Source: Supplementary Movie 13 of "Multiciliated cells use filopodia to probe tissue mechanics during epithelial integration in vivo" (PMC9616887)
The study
The authors film the skin of living Xenopus laevis embryos (early neurula, about stage 13), where multiciliated cell (MCC) precursors move up from a deeper layer and join the superficial epithelium of mucus-producing goblet cells. They study the mechanical interplay between the joining cell and the goblet cells, especially at vertices, the points where three or more goblet cells meet.

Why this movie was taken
It gives an orthogonal (XZ, side-on) view of an MCC and the vertices of the overlying goblet cells. Green is the F-actin marker LifeAct-RFP, driven by the MCC-specific α-tubulin promoter, so it marks MCCs only. Magenta is LSR-3xGFP in the goblet cells; LSR is a vertex protein that forms string-like structures running down from the surface at each vertex. Overlap of green and magenta looks white. No treatment is described for this movie. Single panel; confocal imaging; the printed clock runs from 0 to 202 min over 102 frames, about 2 min apart. Scale bar 5 µm.

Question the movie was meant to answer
How do the positions of the goblet-cell vertices change over time, and how does this relate to where the MCC is?

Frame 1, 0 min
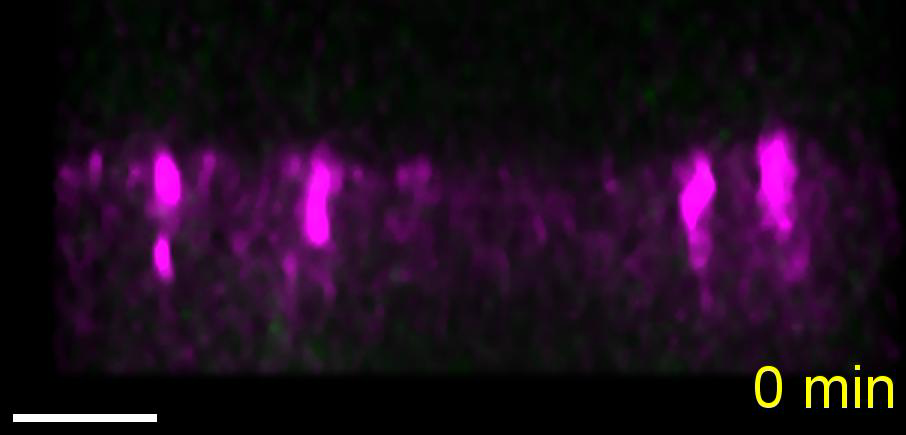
The outer skin of this embryo is a sheet of mucus-producing goblet cells, sealed to one another along their sides and, where three or more meet, by specialised vertex junctions. LSR (angulin-1) marks these corners; in other epithelia angulins recruit tricellulin to help close the gap between the cells [PMC4378975]. MCC precursors are born in the layer beneath and must climb between goblet cells without opening the barrier. In this skin they are known to remodel the overlying junctions and anchor at vertices [PMC12274442], and a joining cell probably uses actin-based protrusions and contractility to find and work on them. The movie asks whether the vertices hold still or shift as an MCC approaches.

At the start, the goblet layer looks intact and no MCC body can be identified. Four LSR strings hang from near the apical surface, mostly about 3–4 µm deep, one broken into two segments and others trailing off faintly. They form two pairs, roughly 5 and 3 µm apart, separated by about 13 µm with no strong vertex in this plane. LifeAct is near background except for a faint patch some 6 µm down, below the faint tail of one inner string, so an MCC process may already lie just beneath that corner. The cell body is probably deeper or outside this section, or its α-tubulin promoter may have produced too little reporter so far. These spacings are therefore the baseline for later vertex movement.

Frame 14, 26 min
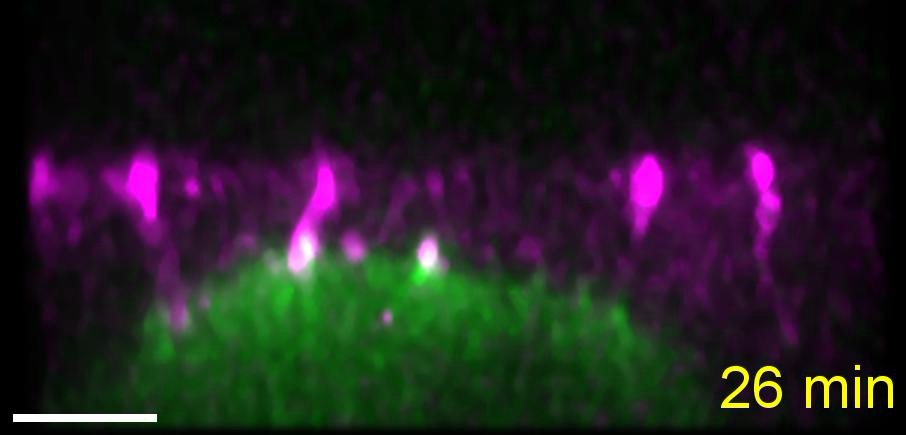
The MCC has now come up under the goblet layer, with its actin processes arriving at the vertices before its body does. The first string lengthens downward at 2 min and meets a small LifeAct tip at its lower end; a thin process is there again at 8 and 10 min. Fainter LifeAct tips rise under the far flanking vertex at 4–6 and 12–16 min, so both corners are approached from early on. By 18 min a broad dome is in view, with bright actin at the first string's lower tip. The dome then rises from about 5 to 3.5 µm below the surface, and the string, which had lengthened, shortens. A second LSR–LifeAct spot sits on the dome by 26 min. Actin protrusions are probably gripping the strings, though close apposition blurred in z could also give overlap.

The two vertices flanking the MCC draw together, from about 13 to 11 µm, while each moves farther from its outer neighbour. This drift starts before the dome appears but alongside these early processes, so probing from below may already be pulling, or goblet cells may be rearranging independently. The MCC's rapid arrival favours a deep position at the start over weak reporter.

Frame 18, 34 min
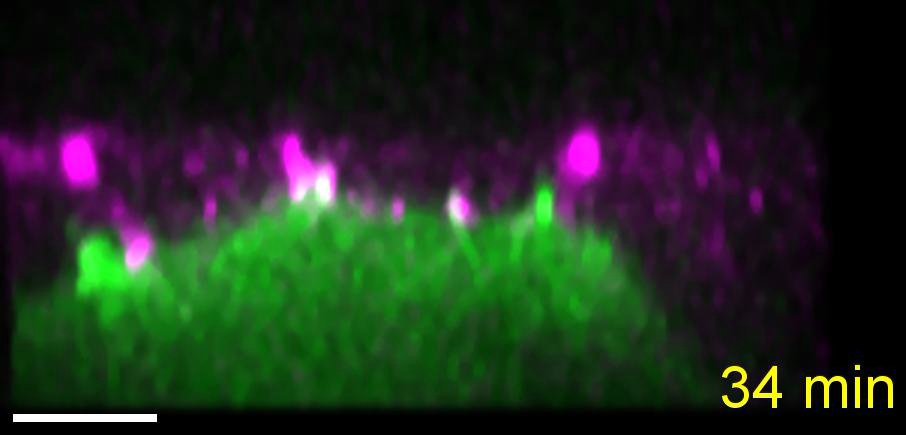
The MCC is now exploring several vertices at once, sending out short-lived actin protrusions while holding on to the first string. At 28 min, a finger of LifeAct about 3 µm long reaches from the far shoulder toward the second flanking vertex. It has bent back by 30 min and shrunk by 32 min, and a short actin spike stands under that vertex at 34 min. On the opposite shoulder, a straight process rises beside the outer string's deep LSR segment at 30 min, then collapses into a bright actin mass next to it. Such quick extension and retraction probably reflects polymerisation followed by actomyosin pulling.

The first string shortens from about 4 to 2.3 µm as the dome climbs, still capped with actin. The flanking vertices hold near 11 µm until 30 min, then close to about 10 µm after the probing. This timing fits pulling, but goblet-cell movement could contribute. The outer vertex, although probed, still separates from its neighbour, so contact alone does not draw a vertex inward.

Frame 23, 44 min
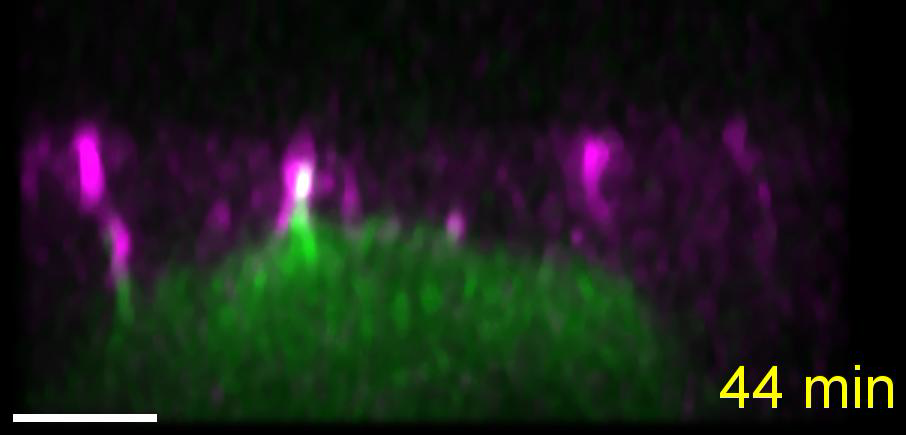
The MCC now concentrates its effort on the first vertex, sending an actin protrusion up into the junction instead of resting against its lower end. After a brief phase in which the string looks split at 38 min, LifeAct sharpens into a cone at 40 min and then a narrow spike, its tip about 1 µm below the top of the string by 44 min. Overlap with LSR suggests that the MCC is wedging between the goblet cells along their shared corner, although z-blur could exaggerate this. The dome itself does not climb, so the protrusion leads the cell body.

Elsewhere, contacts change. The actin mass at the outer string disperses, leaving a thin LifeAct thread in line with the tip of the straightened string, so contact there narrows but is not lost. The far actin spike is gone by 36 min, though LSR threads from that vertex reach the MCC at 36 and 42 min.

The flanking vertices hold near 10 µm apart, so deeper insertion has not yet brought further convergence.

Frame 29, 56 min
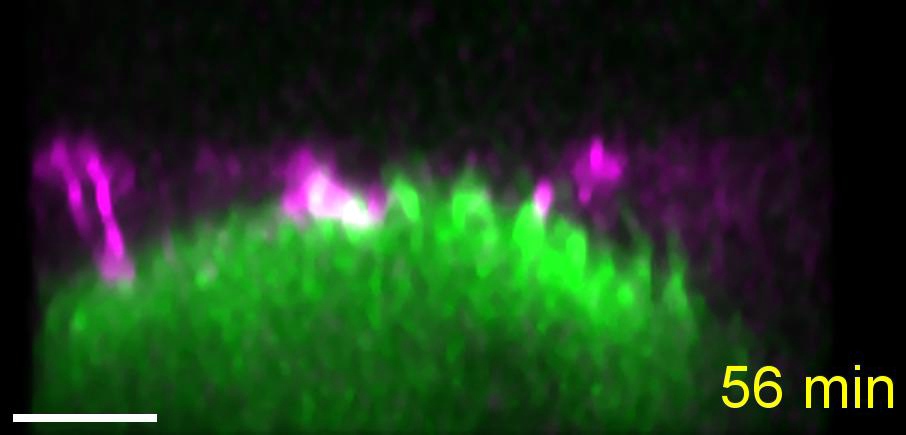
The MCC now resumes its climb and spreads its grip, working on both flanking vertices at once. At the far one, a LifeAct process meets the string's lower end at 46 min, and by 50 min a slanting, beaded LSR thread joins the vertex to a dense actin bundle. By 54 min the thread is no longer continuous in this section, leaving an LSR spot on the dome that sits on an actin peak at 56 min. The MCC probably pulled the string until it thinned, or tilted it out of the plane; whether it broke cannot be told.

The dome rises from nearly 3 to about 1.5 µm below the surface, mostly after 50 min, as actin spikes spread along its far shoulder. The first vertex's deep spike recedes by 48 min, so that insertion was transient. LSR then gathers with actin into a broad patch there; a spot on the dome may have slid in.

The outer string meets a LifeAct cone on the shoulder at 48 min. From 50 min it appears as two roughly parallel LSR strands, both running down to the MCC; they may be two close corners seen together, or one string splayed where the MCC holds it. Despite this engagement, the flanking vertices stay about 10 µm apart.

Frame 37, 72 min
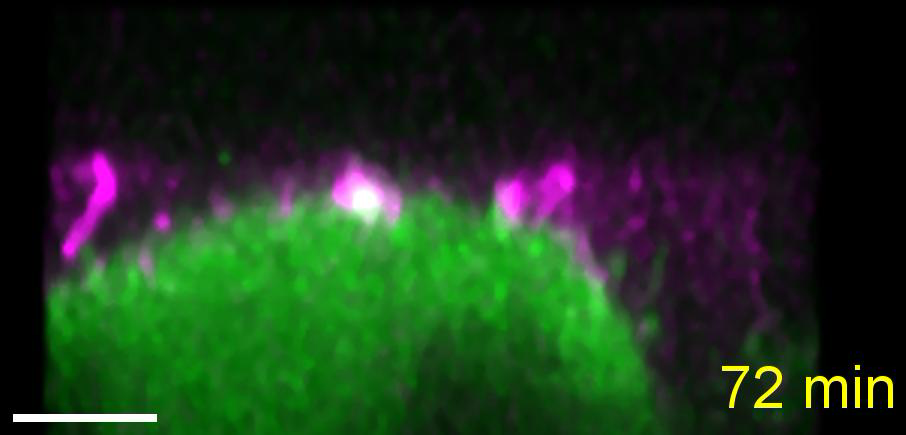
The MCC now draws its two flanking vertices together while its body barely climbs. Between 62 and 70 min they close from nearly 10 to about 7 µm apart, then hold at 72 min, with the dome still about 1.5 µm below the surface. This fits tension from the MCC's actin cortex, though myosin is not visible and goblet-cell movement could add to it.

Before and during convergence, the actin spikes collapse by 58 min, and LifeAct gathers into dense foci. LSR on the far side brightens against a strong actin patch at 66 min, and slanting LSR beside it soon leads back to the vertex, consistent with a string that stayed attached. LSR scattered over the dome at 64–66 min condenses around actin at the first vertex.

The outer string's two strands form a narrow loop at 58–60 min, with bright LifeAct at the foot by 60 min, and are a single string by 62 min that carries LifeAct through 64 min. Its vertex nevertheless ends farther from the first, about 9 µm away. Its lower end swings away from the MCC by 72 min, perhaps released or pushed by the spreading shoulder. Pulling is thus selective, or opposed there.

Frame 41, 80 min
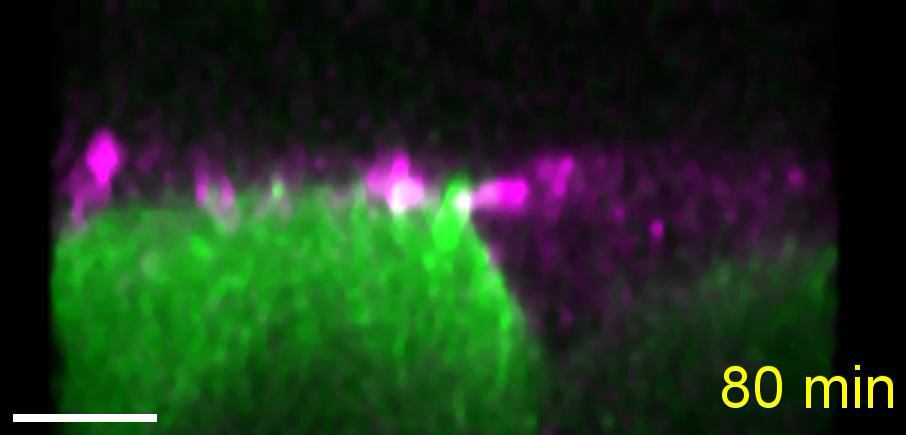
The MCC tightens its hold on the far vertex as the flanking vertices draw closer, from about 7 to 5.5 µm apart. By 80 min a dense actin wedge stands at the edge of the far shoulder, and LSR stretches almost horizontally from its tip toward that vertex. A string that once hung downward and now lies sideways suggests inward pulling, though the first vertex also moves toward the far one.

The near shoulder rises by roughly 2 µm, mostly after 74 min, flattening the dome. It regains LifeAct contact with the outer string at 74 and 78 min, so the earlier release was brief. That vertex still ends farther from the first, now about 10 µm.

The far shoulder recedes about 4 µm between 78 and 80 min. Because a faint second LifeAct-positive profile, probably a neighbouring MCC, appears at the same moment, a shift in the optical section could explain part of this jump.

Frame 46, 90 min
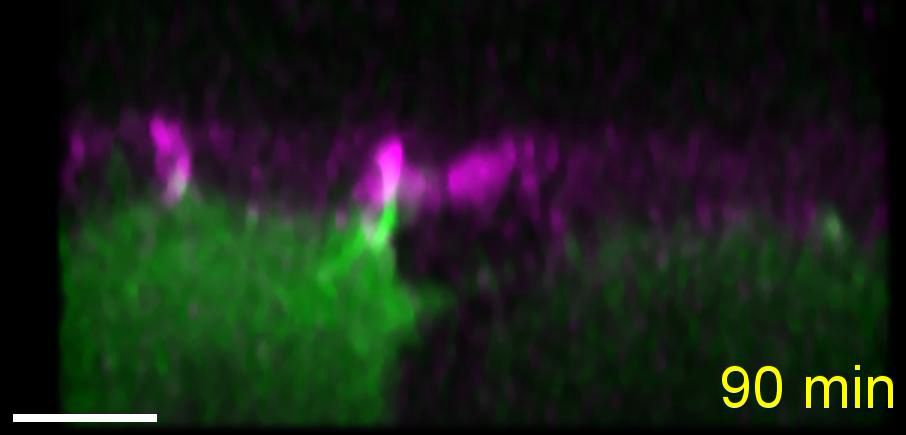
The MCC now draws its hold onto the first vertex while all three nearby vertices converge, including the outer one that had been separating. The outer vertex closes on the first from about 10 to 8 µm. Its string slants toward the MCC and carries LifeAct at its lower end by 88–90 min, consistent with engagement and pulling. The flanking vertices also approach, from about 5.5 to 4 µm apart.

The actin wedge gives way to a dense lateral cortex at 82 min, then a roughly 5-µm cable entering the first vertex's string at 86 min. Such a cable could transmit tension, but it is transient: only a short, oblique strand remains at 90 min. Meanwhile the far shoulder keeps receding, leaving a faint bridge toward the far LSR, so direct pulling there is less certain.

The MCC's top sits about 1 µm deeper by 90 min, probably a partial withdrawal, although LifeAct also dims. From 84 min, a deeper side process extends toward the presumed neighbouring MCC, then shortens.

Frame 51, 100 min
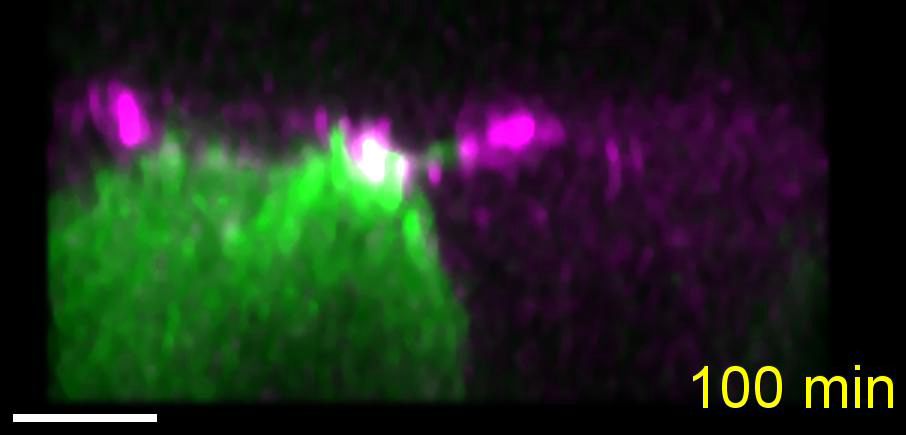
The MCC now commits to the first vertex, reshaping its front into a cone whose apex sits on that corner. The cable at 92 min thickens from 94 min, and by 96–98 min LifeAct and LSR form a compact, roughly 2-µm patch where the string had hung. The MCC has probably reeled the string in, or clustered LSR around its leading actin. The cell body follows to within about 1–1.5 µm of the vertex top, so the earlier withdrawal was brief, and its deep flank, after a burst of side protrusions, spreads smoothly about 3 µm past the vertex. By 100 min the patch is uneven and an actin spike stands beside it; no apical opening is visible.

Convergence pauses and partly reverses: the flanking vertices widen from about 4 to 5 µm as the nearly horizontal LSR strand between them thins into beads, perhaps as tension there relaxes. The outer vertex is cupped by actin at 96 min, yet stays 8–8.5 µm away. The presumed neighbouring MCC fades from this section.

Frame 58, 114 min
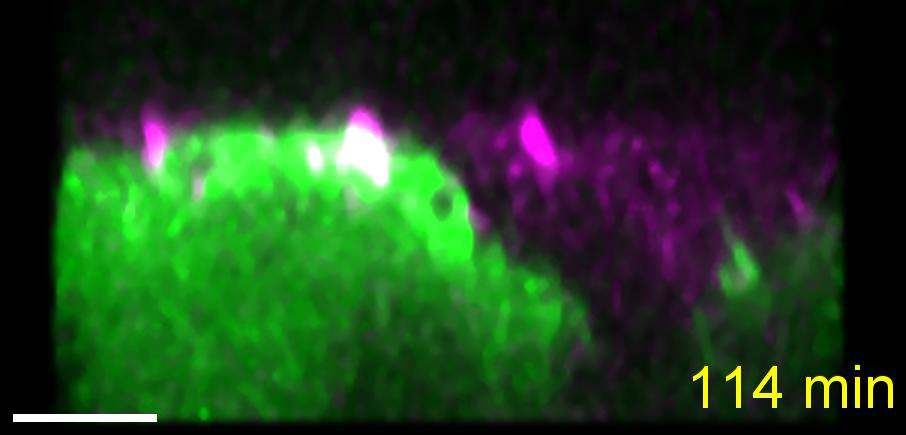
The MCC now spans the outer and first vertices while losing the far one. From 104 min both strings carry LifeAct, and by 114 min a nearly continuous actin cortex roofs the cell between them, roughly 0.6 µm below the vertex tops. These vertices end closer, about 7 instead of 8.5 µm apart, consistent with shared tension, though most of the approach comes before outer-string contact strengthens, so goblet-cell movement may contribute.

The flanking vertices briefly close to about 4 µm, then separate to 6 µm. By 102 min the horizontal LSR strand has gone; by 104 min the far string trails deep and away from the MCC, then shortens. This supports release and relaxation, although the neighbouring LifeAct-positive cell, back in the section, could also influence that side.

The MCC's flank retracts by 102 min, sends out a short side process at 104 min, then re-expands beneath the gap. Actin encircles a dark pocket there at 114 min, perhaps a membrane fold or vesicle. The first string regains an upright, actin-coated form, so its earlier compaction was reversible.

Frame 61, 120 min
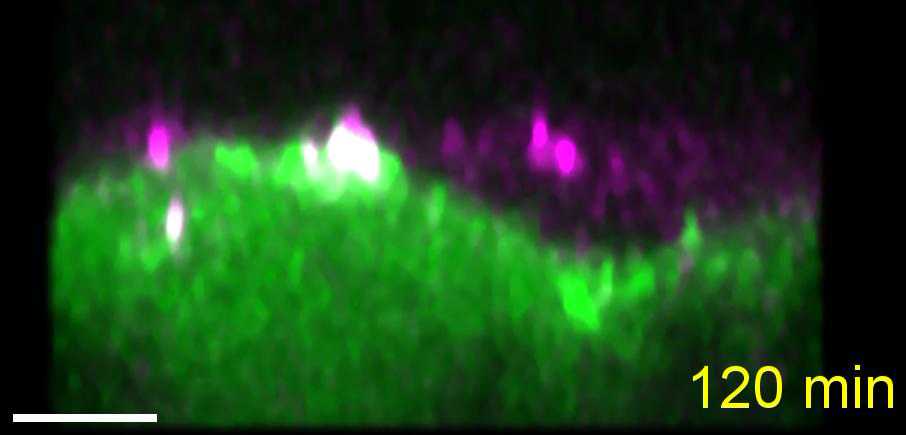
The MCC keeps hold of the first vertex while its cortex relaxes elsewhere and its deep flank spreads under the goblet layer. At 116 min actin thickens beneath the outer string around a small LSR–LifeAct spot, and a blunt lobe bulges from the first vertex toward the far one. By 118 min both have collapsed, leaving a thinner, sloping roof. The actin-ringed pocket shrinks and vanishes with that lobe, favouring a short-lived membrane fold, though a vesicle could also disappear.

The flank and the neighbouring LifeAct-positive cell close the gap between them, meeting in a V at 118 min; by 120 min dense actin marks their apparent contact below the far vertex. This may be adhesion or mutual pushing.

The far vertex drifts from about 6 to 6.5–7 µm from the first, its LSR tilting away from the MCC and splitting into two spots without LifeAct, consistent with continued release. The outer vertex stays roughly 7 µm away, but at 120 min an LSR–LifeAct spot again lies below it, deeper than at 116 min, perhaps a string segment drawn down into a fold of the MCC.

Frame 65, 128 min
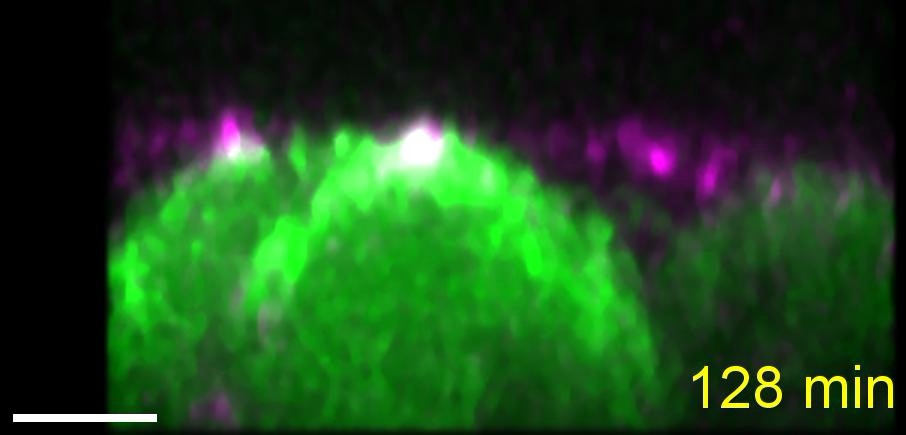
The MCC now gathers its cortex into an arch centred on the first vertex, which stays capped with LifeAct and LSR. At 122 min a dense actin mass surrounds the deep LSR spot below the outer vertex, but it disperses by 124 min and the spot fades. By 128 min thick actin runs down both flanks of a rounded dome, consistent with rising cortical tension.

The new inner flank separates this dome from LifeAct beneath the outer vertex. That lobe could be another MCC or a deeply folded part of the same cell, so the earlier reading that one MCC spans both vertices is now uncertain. The outer vertex ends about 6.5 µm from the first, little changed; its sudden approach at 126 min reverses within one frame and may reflect a section shift.

The far vertex continues to part, from about 7 to 8 µm. Its LSR slants toward the neighbouring LifeAct-positive cell, which has risen roughly 1.5 µm and may be drawing it away, though clear LifeAct overlap is lacking.

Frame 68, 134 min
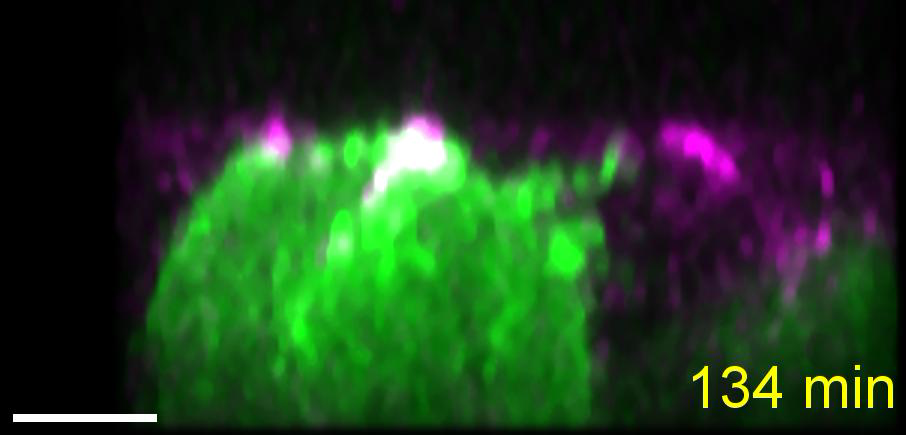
The MCC now casts another reach toward the far vertex, fails to hold it, and consolidates beneath the outer and first vertices. At 130 min its far shoulder extends a club-shaped actin protrusion about 3 µm long, which stops roughly 1 µm short of the far LSR. By 132 min it has broken into beads, and at 134 min only a small spike remains. The far vertex drifts from about 8 to between 9 and 10 µm from the first, so this reach produced no recapture.

The outer and first vertices close from about 6.5 to 5 µm, mostly after 130 min. Thick actin along the inner flank peaks at 130 min, then disperses, leaving one continuous LifeAct-filled body under both. This favours a folded single MCC over two cells, and actomyosin contraction could be drawing the vertices together. LSR at the first vertex grows a slanting, actin-coated tail, perhaps a string under pull.

As its main body drops away by 2–3 µm, the neighbouring LifeAct-positive cell seems to keep a thin process directed at the far vertex at 130 min. At 132 min LifeAct, from either cell, overlaps the lower end of the far LSR, and that vertex shifts about 1 µm away from the first between these frames. The contact is gone by 134 min, so a brief pull by the neighbour is possible but would not explain the whole drift.

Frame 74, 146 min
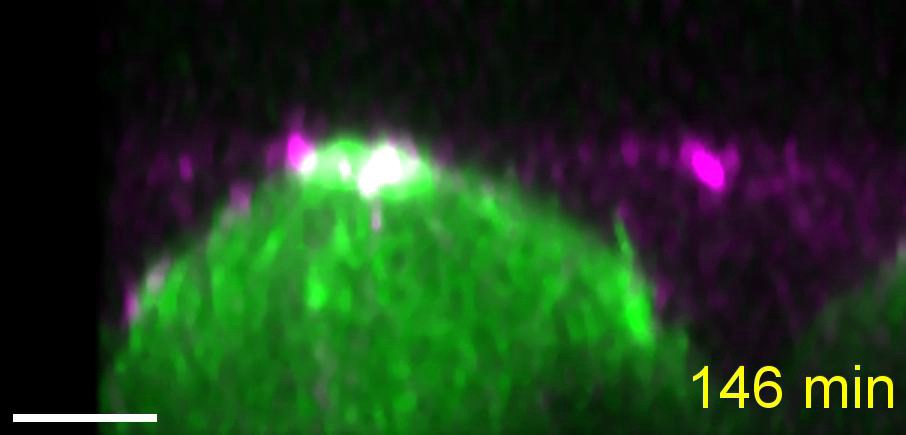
The MCC now narrows its front into a peak between the outer and first vertices, which draw steadily together from about 5 to 3 µm. By 146 min a compact LifeAct cap, some 4–5 µm wide, joins the two strings just beneath the vertex tops. Actomyosin contraction across this small front probably pulls the corners together, although goblet-cell remodelling could contribute and no apical opening is visible.

The far shoulder reaches out again at 136 min, without meeting the far LSR. Its actin gathers into a dense mass at 138 min, and by 140 min the shoulder has become a smooth slope. The deep actin streak, carrying some LSR, disperses by 142 min as the lower body broadens, so the cell now resembles a wide, peaked dome, further supporting a single MCC. LSR spots line its near flank at 144–146 min, perhaps strings of other corners draped over it.

The far vertex, without contact, stays about 10 µm from the first, ending near 11 µm. Convergence therefore follows the MCC's engagement rather than affecting all vertices. A fresh spike on the far flank at 146 min shows that probing continues.

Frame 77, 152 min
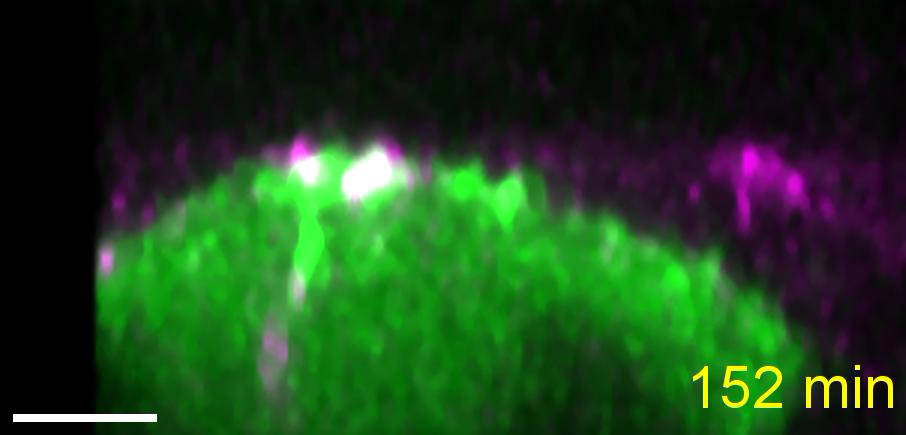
The MCC keeps the outer and first vertices close beneath an actin-rich front, while its body spreads under the goblet layer toward the far vertex. The two held corners stay roughly 2.5–3 µm apart, so convergence has nearly stalled, although the LifeAct cap joining them becomes patchier by 152 min.

The far-flank spike shrinks by 148 min. The shoulder then spreads roughly 5 µm, mostly after 148 min, and fresh actin foci form near its top at 152 min. The far vertex still drifts from about 11 to nearly 13 µm from the first. Its string hangs above the shoulder without clear LifeAct contact, so lying over the MCC is not enough to draw a vertex inward.

Beneath the outer vertex, a deep, slanting LSR streak reappears at 148 min and lengthens by 150 min. At 152 min a thick actin column links it to that vertex, probably lining a groove where the MCC wraps or pulls the string, so the streak that dispersed earlier may only have left the section.

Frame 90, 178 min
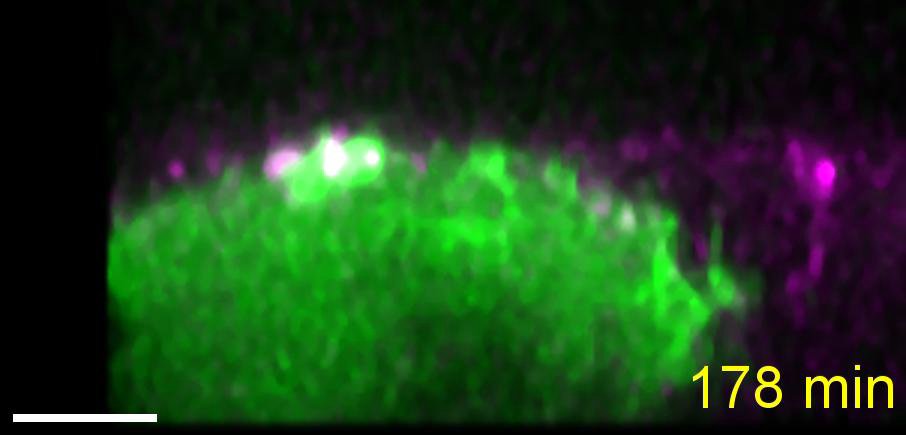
The MCC resumes pulling its two held corners together, so the earlier stall was only a pause, but the approach is not smooth. The outer and first vertices close from about 2.5–3 µm to just over 1.5 µm by 162 min, merge into one LSR mass at 164 min and lie little more than 1 µm apart at 166–168 min, then ease back to just under 2 µm by 170–178 min. The held corners are thus still elastic and can spring apart again, or they shift briefly within the section.

The deep LSR streak and its actin column persist in varying length to 162 min and are gone by 166 min. Beside them, a V-shaped actin fold dents the near flank at 164 min and has vanished by 166 min. The MCC probably reels in or releases this string, though it could leave the section. LifeAct then thickens beneath the pair and by 178 min forms a rounded, lobed cap enclosing LSR spots, perhaps a front preparing to open the junction. No apical opening is visible.

The far shoulder keeps probing: forked processes about 3 µm long at 160 min, an upward spike at 164 min, a smooth edge at 170 min, then new spikes. The far vertex nevertheless recedes from about 13 to 17 µm from the first, again tying convergence to sustained engagement, although goblet-cell movement could contribute.

